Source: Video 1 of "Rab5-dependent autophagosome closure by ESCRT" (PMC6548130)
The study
The authors starve budding yeast of nitrogen to induce autophagy, and compare wild-type cells with mutants lacking ESCRT subunits (such as Snf7 or the Vps4 ATPase) or the Rab5 GTPase Vps21, to test whether and where these proteins act in autophagy.

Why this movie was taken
It is the wild-type reference for a companion movie of vps4Δ cells. Cells express GFP-Atg8 (green), a marker of the preautophagosomal structure and autophagosomes. They were grown in rich medium to log phase, moved to nitrogen-starvation medium (SD-N) for 15 min, then spotted on SD-N agar. Single panel, green channel only; cell outlines and vacuoles are not marked. Spinning-disk confocal, three Z-planes 0.6 µm apart, one time point about every 6 s; playback 10 frames per second. The printed clock runs from about 00:16:59 to 00:37:38; what its zero refers to is not stated. No scale bar. The genotype is not printed in the frames; it is taken from the file number and caption, so it is not fully certain.

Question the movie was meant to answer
How do GFP-Atg8 structures behave over time (number, brightness, position) in a starved wild-type cell?

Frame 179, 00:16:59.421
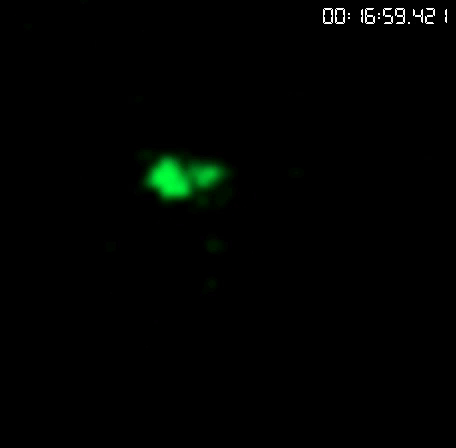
Nitrogen starvation switches a yeast cell to autophagy, in which it wraps cytoplasm in a double membrane and recycles it in the vacuole. In other work, TORC1 shutdown lets the Atg1–Atg13 complex and its scaffold assemble the preautophagosomal structure (PAS) beside the vacuole. Atg9 vesicles and lipid transferred by Atg2 then build a cup, the phagophore, and Atg8 is attached to its phosphatidylethanolamine. The cup must seal before Atg4 strips Atg8 from the outer membrane and the autophagosome fuses with the vacuole. Sealing is a membrane scission problem suited to ESCRT-III, with Vps21 probably acting upstream. This movie sets the normal course: if completion works, each GFP-Atg8 structure should gain signal and then lose it, whereas structures stuck before sealing should linger and accumulate.

The cell has already built its Atg8 structure, so this is a late stage of its growth. Earlier on the same clock, which starts at the recording's first frame, no lasting structure is seen from about 05:00 to 11:30; a burst at 10:08–10:30 comes and goes too fast for assembly and is probably membrane crossing the focal planes. Two structures several spot-widths apart are present by 11:49. One brightens strongly from 12:35, averages about half of the coming plateau signal until 14:07, then keeps gaining more slowly, as expected of Atg8 lipidation on an expanding phagophore. The cell now shows one intense, irregular body beside a dimmer one. The dimmer may be the second early structure, which cannot be followed throughout. Nothing separates an open cup from a sealed autophagosome, and several structures could be blurred together.

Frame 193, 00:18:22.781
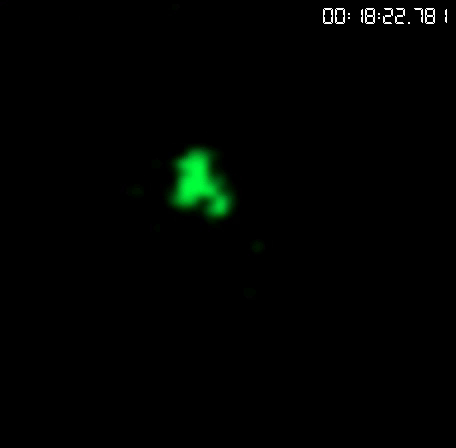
The cell holds its Atg8 on the same two neighbouring membranes for these 83 seconds, with no lasting gain or loss. In other work, one yeast autophagosome takes several minutes to form and clear, so this interval probably covers only part of that cycle.

The dimmer structure shifts around the brighter one, and the pair separates, touches and separates again before ending in contact. That reversal argues against fusion: two mobile structures overlapping within the optical blur would look the same. Their staying close fits a shared anchor, perhaps the vacuole surface where PAS proteins tether phagophores, but confinement in a crowded cytoplasm is also possible.

The bright structure's outline and intensity change within seconds in both directions, too fast and reversible for membrane expansion, so its irregular shape should not be read as phagophore form; tumbling or movement through the three focal planes probably contributes. Nothing yet shows sealing or delivery.

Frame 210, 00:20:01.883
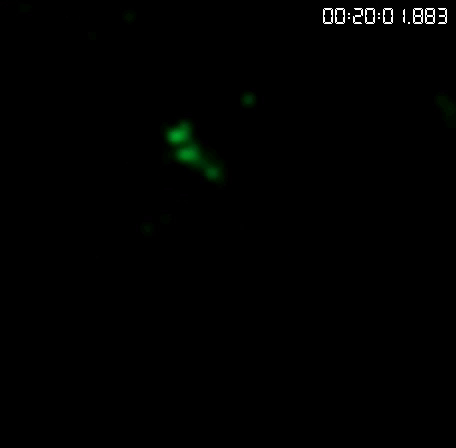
The cell loses most of the signal from its bright Atg8 structure, the first lasting change and the kind of fall expected when an autophagosome is completed and delivered. The structure, now indistinguishable from its dimmer neighbour, stays intense until 19:21, is a crescent at 19:27, and has lost about 80% of its signal by 19:33. The signal then flickers: a patchy body partly returns at 19:44–19:50, is faint at 19:56, and at 20:01 three dim spots lie in a row with about a quarter of the plateau signal.

So abrupt a drop after a steady plateau argues against bleaching. Atg4 may be stripping Atg8 from the outer membrane, or fusion may have released an autophagic body that moves off within the vacuole. However, a fall within twelve seconds is also what membrane leaving the three focal planes would give, and the partial returns show that movement or tumbling contributes. Only a loss that lasts for minutes would favour delivery.

The three spots may be separate phagophores or PAS sites previously hidden in the glare, or remnants of one structure. Without a vacuole marker, fusion itself is not shown, and sealing can only be inferred.

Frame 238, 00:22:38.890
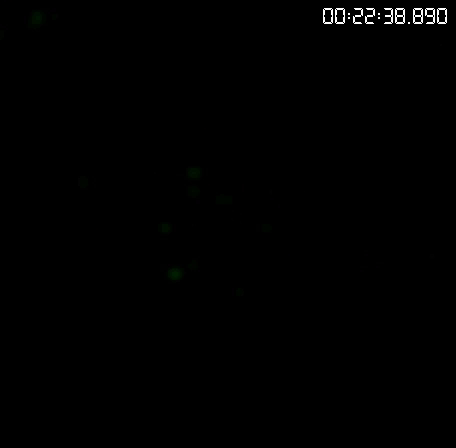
The cell first regains part of its Atg8 signal and then clears nearly all of it from this site. The row of spots is followed at 20:07 and again at 20:18 by an intense, irregular body with about 40% of the earlier plateau signal, dimmer in between. It opens into an arc of spots by 20:23, then one bright spot with faint branches and another spot lying apart at 20:29. From 20:34 the site stays below about an eighth of the plateau: a dim branched patch at 20:51 and 21:19, a compact spot at 21:25, and by 22:38 only scattered faint puncta.

The brief rebounds are too fast for new lipidation, so the membrane had not all gone by 20:01; clustered or tumbling structures shifting through the focal planes explain them best. Full brightness has not returned for over three minutes, which favours delivery, though lasting drift in depth is not excluded.

The later fragments could be an autophagic body breaking up in the vacuole, where, in other work, Atg15 lipase opens the membrane and proteases digest the contents. Freed GFP, or Atg8 released by Atg4, would spread too thinly to register here. None of the remaining puncta has visibly begun to expand.

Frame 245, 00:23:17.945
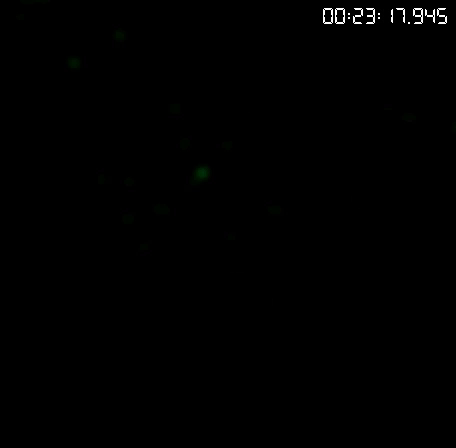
The cell rebuilds no strong Atg8 structure over these 39 seconds, but weak Atg8 keeps reappearing around the cleared site. A bright spot at 22:44, a spot with a faint tail at 22:50 and the compact spot at 23:17 all lie within about three spot-widths of where the bright structure stood, with the site faint or empty in between. Averaged over the interval, this neighbourhood carries several times more signal than any equal area elsewhere in the cell, so independent noise does not explain it.

A PAS holding little Atg8, or residual membrane, shifting through the focal planes would fit; so would autophagic-body remnants tumbling in the vacuole. The other faint puncta, scattered across the cell, reappear in the same place no more often than chance. They are probably photon noise from diffuse GFP-Atg8 in the cytoplasm rather than PAS sites, which weakens my earlier reading of the faintest fragments as breakup products. The isolated bright spot at 23:07, gone five seconds later, lies where a neighbouring cell's faint signal begins.

The continued absence of the strong structure still favours clearance; the 23:17 spot would have to persist and brighten to count as a new phagophore.

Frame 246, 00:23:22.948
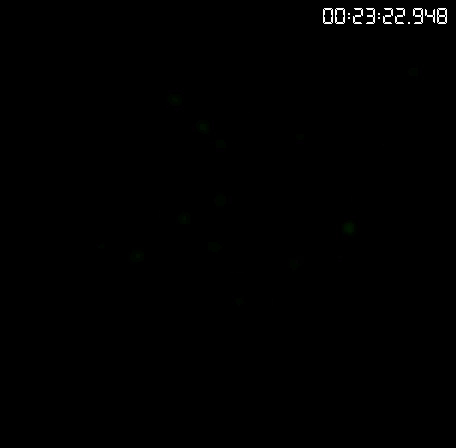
The cell remains in its cleared state, and the compact Atg8 spot seen five seconds ago has not become a phagophore. Its position is now empty, and only dim, scattered puncta surround it, none as bright as that spot was. It therefore fails the test of persisting and brightening. A growing phagophore anchored at the vacuole should not lose its Atg8 this fast, since in other work expansion and Atg4-driven release take minutes.

The spot was probably a small Atg8-bearing vesicle or autophagic-body remnant passing through the focal planes, or a noise peak. A brief excursion of a real PAS out of focus remains possible, and its return at the same place would support that. Most of the faint puncta cannot be matched between these two frames, so they give no reliable count of PAS sites. Nothing here shows a second round of autophagosome formation beginning.

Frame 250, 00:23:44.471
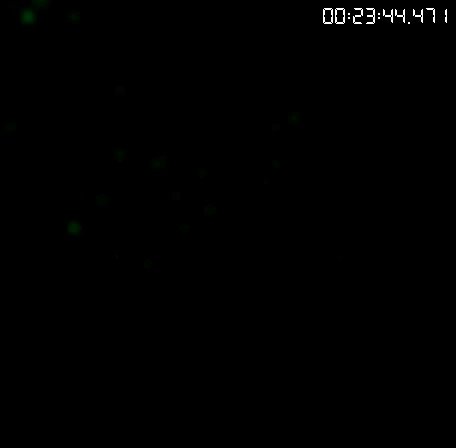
The cell's original site stays cleared: no Atg8 structure has re-formed there in these 21 seconds, and almost none of the faint puncta keeps its place. The brightest spot of the previous frame is also gone, so none of those puncta behaves like an anchored phagophore gaining Atg8.

Two new signals stand out. One is a compact spot beside the scattered puncta. The other is a small cluster far from the original site, with a brighter spot and weaker neighbours cut off by the field edge. The cluster probably lies in another part of the cell or in a neighbouring cell. Grouped signal is somewhat harder to explain as an isolated noise peak, but neither signal was visible 21 seconds ago, and earlier spots this bright vanished within seconds.

Either could be a PAS beginning to recruit Atg8, or a small Atg8-bearing vesicle moving into the focal planes. Only a signal that holds position and brightens over the next minutes would indicate new autophagosome formation.

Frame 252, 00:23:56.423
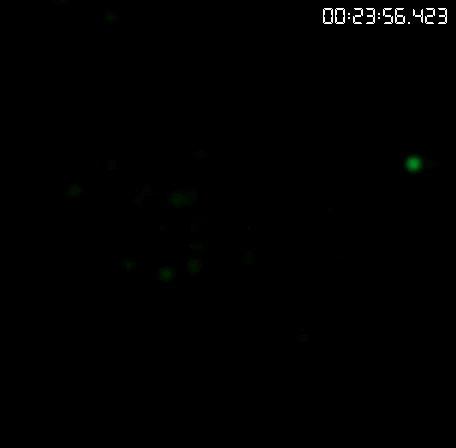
The cell briefly shows Atg8 again at its cleared site, but no sustained assembly follows. At 23:50 a two-lobed signal appears within about a spot-width or two of where the bright structure stood, the strongest there for nearly a minute. At 23:56 a much dimmer, elongated patch lies almost in the same place. The return to the original site and the overlap between frames make real membrane likelier than two noise peaks. It loses most of its signal within six seconds, so a weak PAS, a small Atg8-bearing body or an autophagic-body remnant turning through the focal planes fits better than phagophore growth.

The compact spot of 23:44 is gone within six seconds and fails as a PAS candidate. The edge cluster has not simply faded: at 23:50 its brightest part is stronger and lies cut off by the field border, so by 23:56 it may have left view. It probably belongs to a neighbouring cell.

The brightest signal in over two minutes is a round, isolated spot far from this site, with no visible predecessor at 23:50. Atg8 recruitment to a PAS, which takes minutes in other work, should not produce this in six seconds. Movement into focus in a neighbouring cell or a single-frame detector event is likelier.

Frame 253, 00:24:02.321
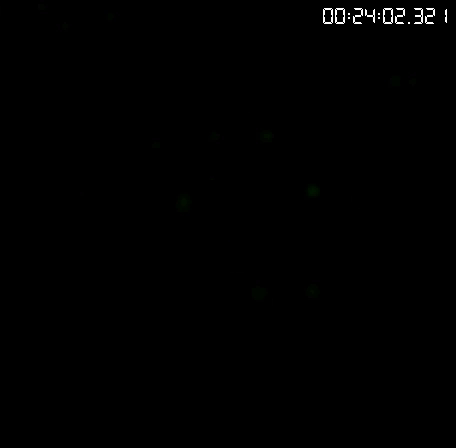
The cell still builds no new autophagosome, and the isolated bright spot fails as a PAS candidate: six seconds later its position is empty, with no similarly bright spot nearby that could be its displaced form. Neither Atg4 release nor vacuolar delivery would be expected to erase a real Atg8 structure between two frames, so a single-frame detector event now looks likeliest, with a quick pass through the focal planes as the alternative.

One weak Atg8 signal does hold roughly its place. The patch that was two-lobed at 23:50 and elongated at 23:56 is now a small, dim body in almost the same position, while nearly all the puncta around it have been replaced. Three consecutive frames make a real membrane more plausible than noise, perhaps an autophagic-body remnant or a PAS holding little Atg8. It is dimming, however, so phagophore expansion is not supported; a PAS should stay there and brighten over the coming minutes.

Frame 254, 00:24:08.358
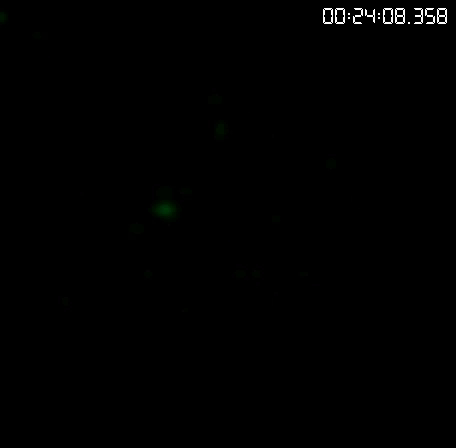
The cell now shows one Atg8 signal clearly stronger than anything in the previous frame, but a single frame cannot establish that a new PAS is assembling. The signal is broad, tapers to one side and has faint patches beside it, which fits membrane carrying Atg8 better than an isolated noise peak.

The nearest earlier candidate is a dim body about one spot-width away, whose own position is now empty. If they are the same structure, it moved and brightened within six seconds. That probably reflects a small Atg8-bearing body or autophagic-body remnant moving into the focal planes, since Atg8 recruitment takes minutes in other work. A PAS coming into focus remains possible.

Most other puncta have again been replaced, and one faint punctum has only a slightly brighter near-match. A true PAS or phagophore should hold this place and keep gaining Atg8; earlier bright spots failed that test within seconds.

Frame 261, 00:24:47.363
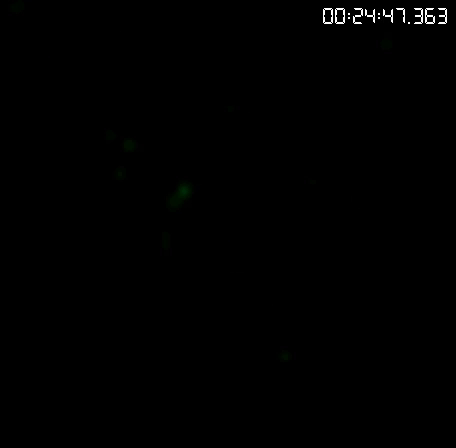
The cell keeps returning Atg8 signal to one small neighbourhood for 39 seconds, within a few spot-widths of the cleared structure, though without steady growth. The broad signal of 24:08 is followed by two spots at 24:13, near-absence at 24:19, a faint patch at 24:25, two weakly linked spots at 24:36 and two stacked spots at 24:41. It ends as a small two-lobed body, dimmer than the spots six seconds earlier. Together with the weak signals near this site at 22:44, 22:50, 23:17 and 23:50, this suggests that some Atg8-bearing membrane never wholly left.

Recurrence in one place is hard to explain by independent noise peaks: over the interval this neighbourhood carries many times the signal of any equal area elsewhere in the cell. A weak PAS moving in and out of the focal planes would fit, as would several small Atg8 vesicles or autophagic-body remnants confined together. Photon noise could also break one dim, blurred source into changing spots, so their number need not count separate membranes.

My earlier test of single spots was therefore too strict: a faint PAS could fail it. Phagophore expansion would still require this neighbourhood's total Atg8 signal to rise over minutes.

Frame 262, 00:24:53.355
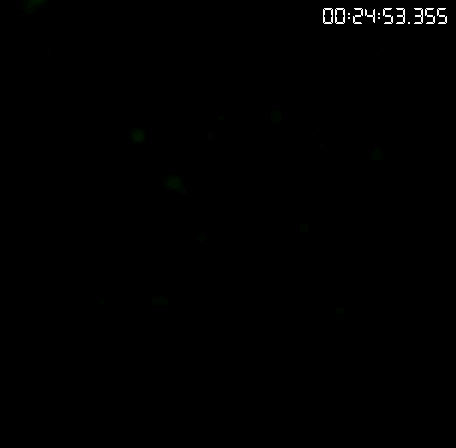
The cell again keeps Atg8 in the same small neighbourhood, but the signal is weaker, so a lasting structure gains some support and phagophore expansion does not. The two-lobed body is now one dim, rounded body with a faint tail. The tail lies where the brighter lobe was, while the main body sits about one spot-width away. A faint PAS or autophagic-body remnant shifting or turning through the focal planes would explain this. Loss of Atg8 through Atg4 is a poor explanation for a six-second dip in a signal that has already fluctuated both ways.

A second compact spot nearby is slightly brighter than a punctum seen about one spot-width away in the previous frame. It may be the same small Atg8-bearing membrane, but one pairing cannot separate movement from replacement. Most other puncta have no clear match, so they still give no count of PAS sites.

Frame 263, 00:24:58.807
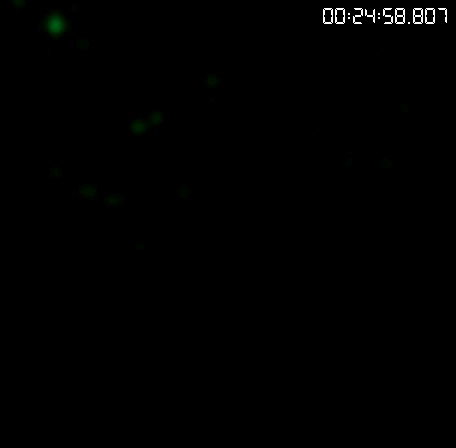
The cell's Atg8 is very faint for this moment at the neighbourhood followed since 24:08: its rounded body is replaced by a weak punctum about one spot-width away. The signal there was almost as faint at 24:19 and then recovered, so one dim frame says little about whether a weak PAS persists. A membrane leaving the focal planes would explain the drop better than Atg4 stripping it within six seconds. Growth is still not supported.

The compact spot nearby holds better: Atg8 signal remains within about a spot-width of its earlier position for a third consecutive frame, at similar brightness and now with a dimmer partner beside it. This makes a real Atg8-bearing membrane likelier, perhaps a weak PAS with a vesicle or autophagic-body remnant alongside, but it is not growing.

The strongest signal is a round spot near the field edge, where only a dim elongated patch at the border was visible before. Atg8 signal at this edge has come and gone since 23:44, so this is probably a structure of a neighbouring cell moving into view and focus. Atg8 recruitment would probably be too slow to produce it in six seconds.

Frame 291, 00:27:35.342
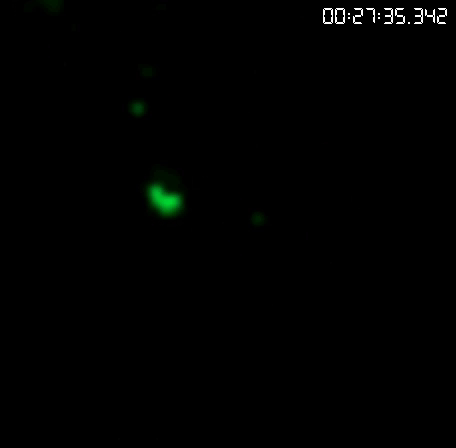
The cell now builds up a strong Atg8 structure, the first sustained gain since clearance and the best evidence so far for a second round of autophagosome formation. A two-lobed body appears at 25:27 almost where the weak pair lay, so that pair, which I described as not growing, may have been an early PAS. It dims to a spot and faint patch at 25:50 and returns brighter at 26:17. The structure then gains signal unevenly for about a minute, peaks near 27:18 and is still intense at 27:35.

In other work phagophores expand within minutes (PMC10148235), so this rise could be Atg8 lipidation on an expanding cup. The structure also travels. It passes through intermediate positions from its 25:27 place to its 26:17 one, and from 26:44 to 27:01 it shifts toward the site of the first structure. It then jumps about three spot-widths by 27:07, leaving nothing behind. One moving structure explains this better than a second one appearing, but movement and focus must contribute to the brightening.

The final crescent resembles a cup, but a bent cluster could look the same. The bright signal at the field edge returns at 25:21, so a neighbouring cell probably has an Atg8 structure of its own there.

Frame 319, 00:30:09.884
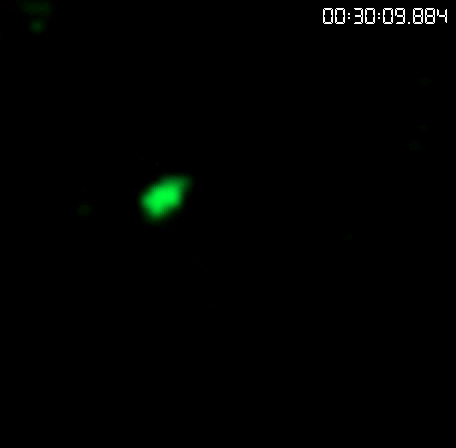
The cell loses most of the Atg8 signal from its rebuilt structure, regains part of it, loses it again, and then recovers fully at nearly the same site, ending stronger than the crescent. The crescent flickers from 27:46 and is a spot with faint patches at 28:03 and very dim by 28:19. A dim ring-like body beside a spot returns at 28:25 and signal lasts until 28:42, but little remains from 28:47 to 29:09. Then the signal rises nearly twentyfold within about 22 seconds, between 29:04 and 29:26, to an intense compact body.

This could be one autophagosome completing and another assembling at a reused PAS. However, the rise is far too fast for phagophore expansion, which takes minutes in other work, and weak signal never leaves the site. One structure or cluster moving out of and back into the focal planes is therefore the better explanation. The ring could be Atg8 outlining an autophagosome or autophagic body, but defocus could mimic it.

Dimming here can thus be followed by recovery, so a sharp fall alone does not show delivery. The first loss differs because strong signal stayed away for over five minutes.

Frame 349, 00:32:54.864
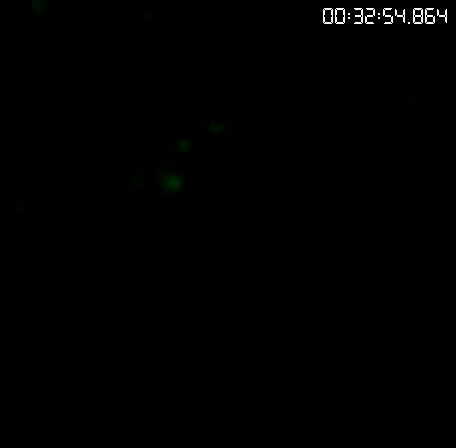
The cell holds a strong Atg8 structure in one small region for more than two minutes, then loses nearly all of it within about 12 seconds: a plateau and sharp fall like the first. The structure is still bright at 32:32, splits into two dim bodies at 32:37 and is almost gone at 32:43. By 32:49 the site is empty; a weak spot with a faint fringe is there at 32:54, so that spot has reappeared rather than steadily remained.

Such a fall fits a completed autophagosome fusing with the vacuole, followed by autophagic-body breakdown, with the spot perhaps a remnant or a reused PAS. However, Atg8 here has already dimmed and recovered just as abruptly, so the loss must last before it counts as delivery; drift out of the focal planes remains possible.

During the plateau the body turns from elongated to triangular, branched, compact and spiked while its total signal rises only slightly, at a little over half of the first structure's. Clustered or tumbling membranes explain the shape changes better than one expanding cup. The smaller signal suggests less Atg8-bearing membrane in this round, or a structure partly out of focus. The sustained signal makes the 30:09 recovery more than a brief flicker, but does not show whether it was a new structure.

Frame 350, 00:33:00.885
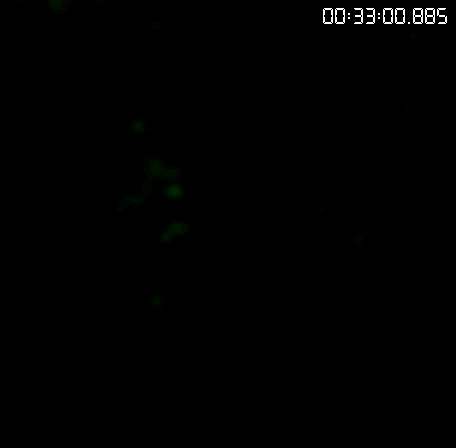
The cell keeps its Atg8 low for another six seconds, so the sharp loss just before is not immediately reversed. This is still far too short to confirm delivery, because the 28:52 dimming lasted longer before recovering.

One weak Atg8 spot remains within about a spot-width of its earlier position, now smaller and without its broad halo. It could be a PAS left behind for reuse or a remnant of the lost structure; only a sustained rise in its signal would support reuse.

Around it, the faint fringe gives way to a dim branched patch that overlaps the fringe's position and extends farther out, and a weak two-lobed body appears on the opposite side. Fragments of an autophagic body moving apart in the vacuole could look like this, much as after the first loss. However, the two clearest neighbouring puncta have vanished and others have appeared elsewhere, so turnover through the focal planes or smoothed noise explains the scatter equally well. Breakup is therefore not shown.

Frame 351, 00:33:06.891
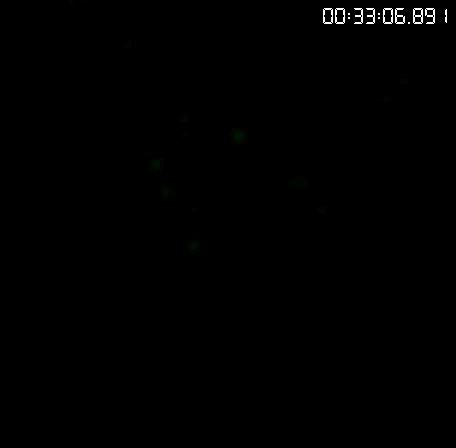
The cell's Atg8 signal falls further at the site of the recent loss, so the clearance reading holds for about 12 seconds after 32:54. That is still shorter than the dimming that later recovered, so delivery to the vacuole remains unconfirmed.

The residual Atg8 spot is probably the dimmer one now within a spot-width of its old position. If so, it has weakened rather than recruited Atg8, giving no support yet for a reused PAS, although six seconds is too short to exclude one. A shift in depth could account for the dimming.

The branched patch is reduced to a compact spot overlapping its former brightest part, so some membrane may persist there. The two-lobed body is gone; a single spot more than a spot-width away could be its remnant. An autophagic body dispersing in the vacuole could produce this, but so could puncta crossing the focal planes or noise. The strongest spot, farther from the site, has no visible predecessor and does not yet count as a new PAS.

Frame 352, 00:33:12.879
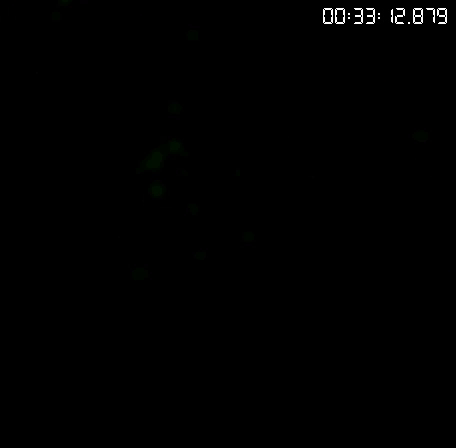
The cell does not continue its Atg8 loss: signal at the site rises slightly, so the further fall I reported at 33:06 was probably fluctuation. The signal is still far below the earlier plateau, so clearance is neither confirmed nor reversed.

The compact spot left by the branched patch is now a broader, elongated body, faintly linked to a new spot beside it. Atg8 signal has overlapped here for three consecutive frames, which makes persistent membrane likelier than noise. An autophagic-body remnant or small cluster turning through the focal planes would explain its broad, compact, then broad form better than Atg8 recruitment within six seconds. The link could be optical blur.

The residual spot probably persists too, displaced by less than a spot-width and slightly brighter. That keeps a reused PAS possible, but a sustained rise is still needed. The strongest distant spot has vanished, failing as a PAS candidate, and the possible two-lobed remnant has at most a much dimmer match nearby.

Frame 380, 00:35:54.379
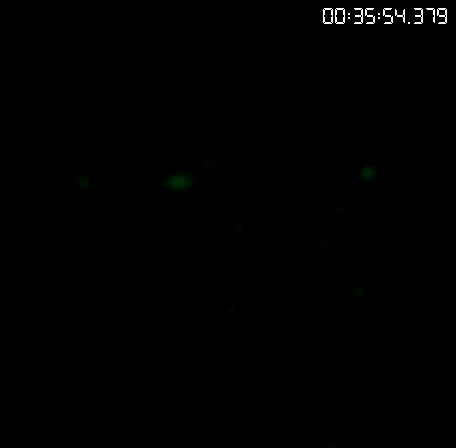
The cell keeps Atg8 far below its plateau for about three minutes after the sharp loss, longer than the dimming that recovered around 29:20, so autophagosome completion and delivery gain support, though drift in depth remains possible. The site is not silent. A patch with a spot at 33:24 and two stacked spots at 33:30, one of them bright, briefly bring the signal to about a fifth of the plateau. A paired body follows at 33:41, a compact elongated one at 33:53, a broad, dim patch at 34:04, and near-background signal from 34:21 to 35:26. Autophagic-body breakdown could produce this decline, but shifting focus could too.

From 35:32 Atg8 gathers again near the old site: a branched body at 35:37, a bright round spot at 35:43, a broad body at 35:48 and an elongated one at 35:54. Five consecutive frames make real membrane much likelier than noise. It may be a reused PAS starting another round, or residual membrane turning into focus; it must gain Atg8 over minutes to count as a phagophore.

The strongest isolated signal of the quiet minute, a round spot at 34:32, matches the position of a dimmer one at 33:41 but is absent at 34:04 and 35:26. Movement through focus, chance or a detector artefact remains possible.

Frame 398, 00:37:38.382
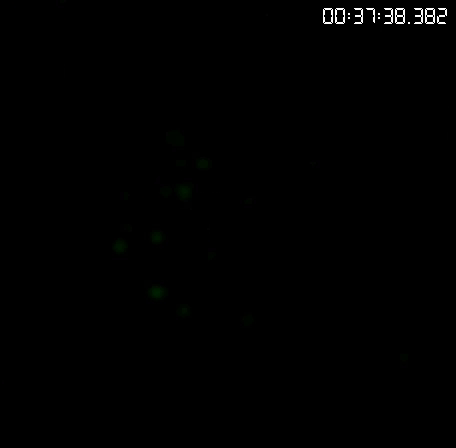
The cell keeps gathering weak Atg8 near the old site for about another minute but builds no lasting phagophore before the movie ends. The elongated body of 35:54 becomes a taller, two-spot body at 36:04, is weaker at 36:10, brighter and compact at 36:27, nearly absent at 36:33, broad and branched at 36:43, a small spot at 36:54, and gone by 37:06. So short and uneven a signal, never more than a fraction of the earlier plateaus, suits a small cluster or remnant passing through focus, or an abortive PAS, better than a full autophagosome cycle. A weak spot back near that site at 37:38 keeps PAS reuse possible.

Several spot-widths away, a second Atg8 signal recurs loosely from 36:10, peaks at 37:16, then weakens. It could be a young PAS, but its jumps between positions do not suggest a stable anchor.

The strong signal lost by 32:43 has now stayed away for almost five minutes, making completion and delivery more likely, though fusion was never visible. Bleaching may dim late structures. The cell shows two plateau-and-loss episodes and ends with weak, scattered puncta, with no accumulation of the kind expected if autophagosomes were stuck before sealing.

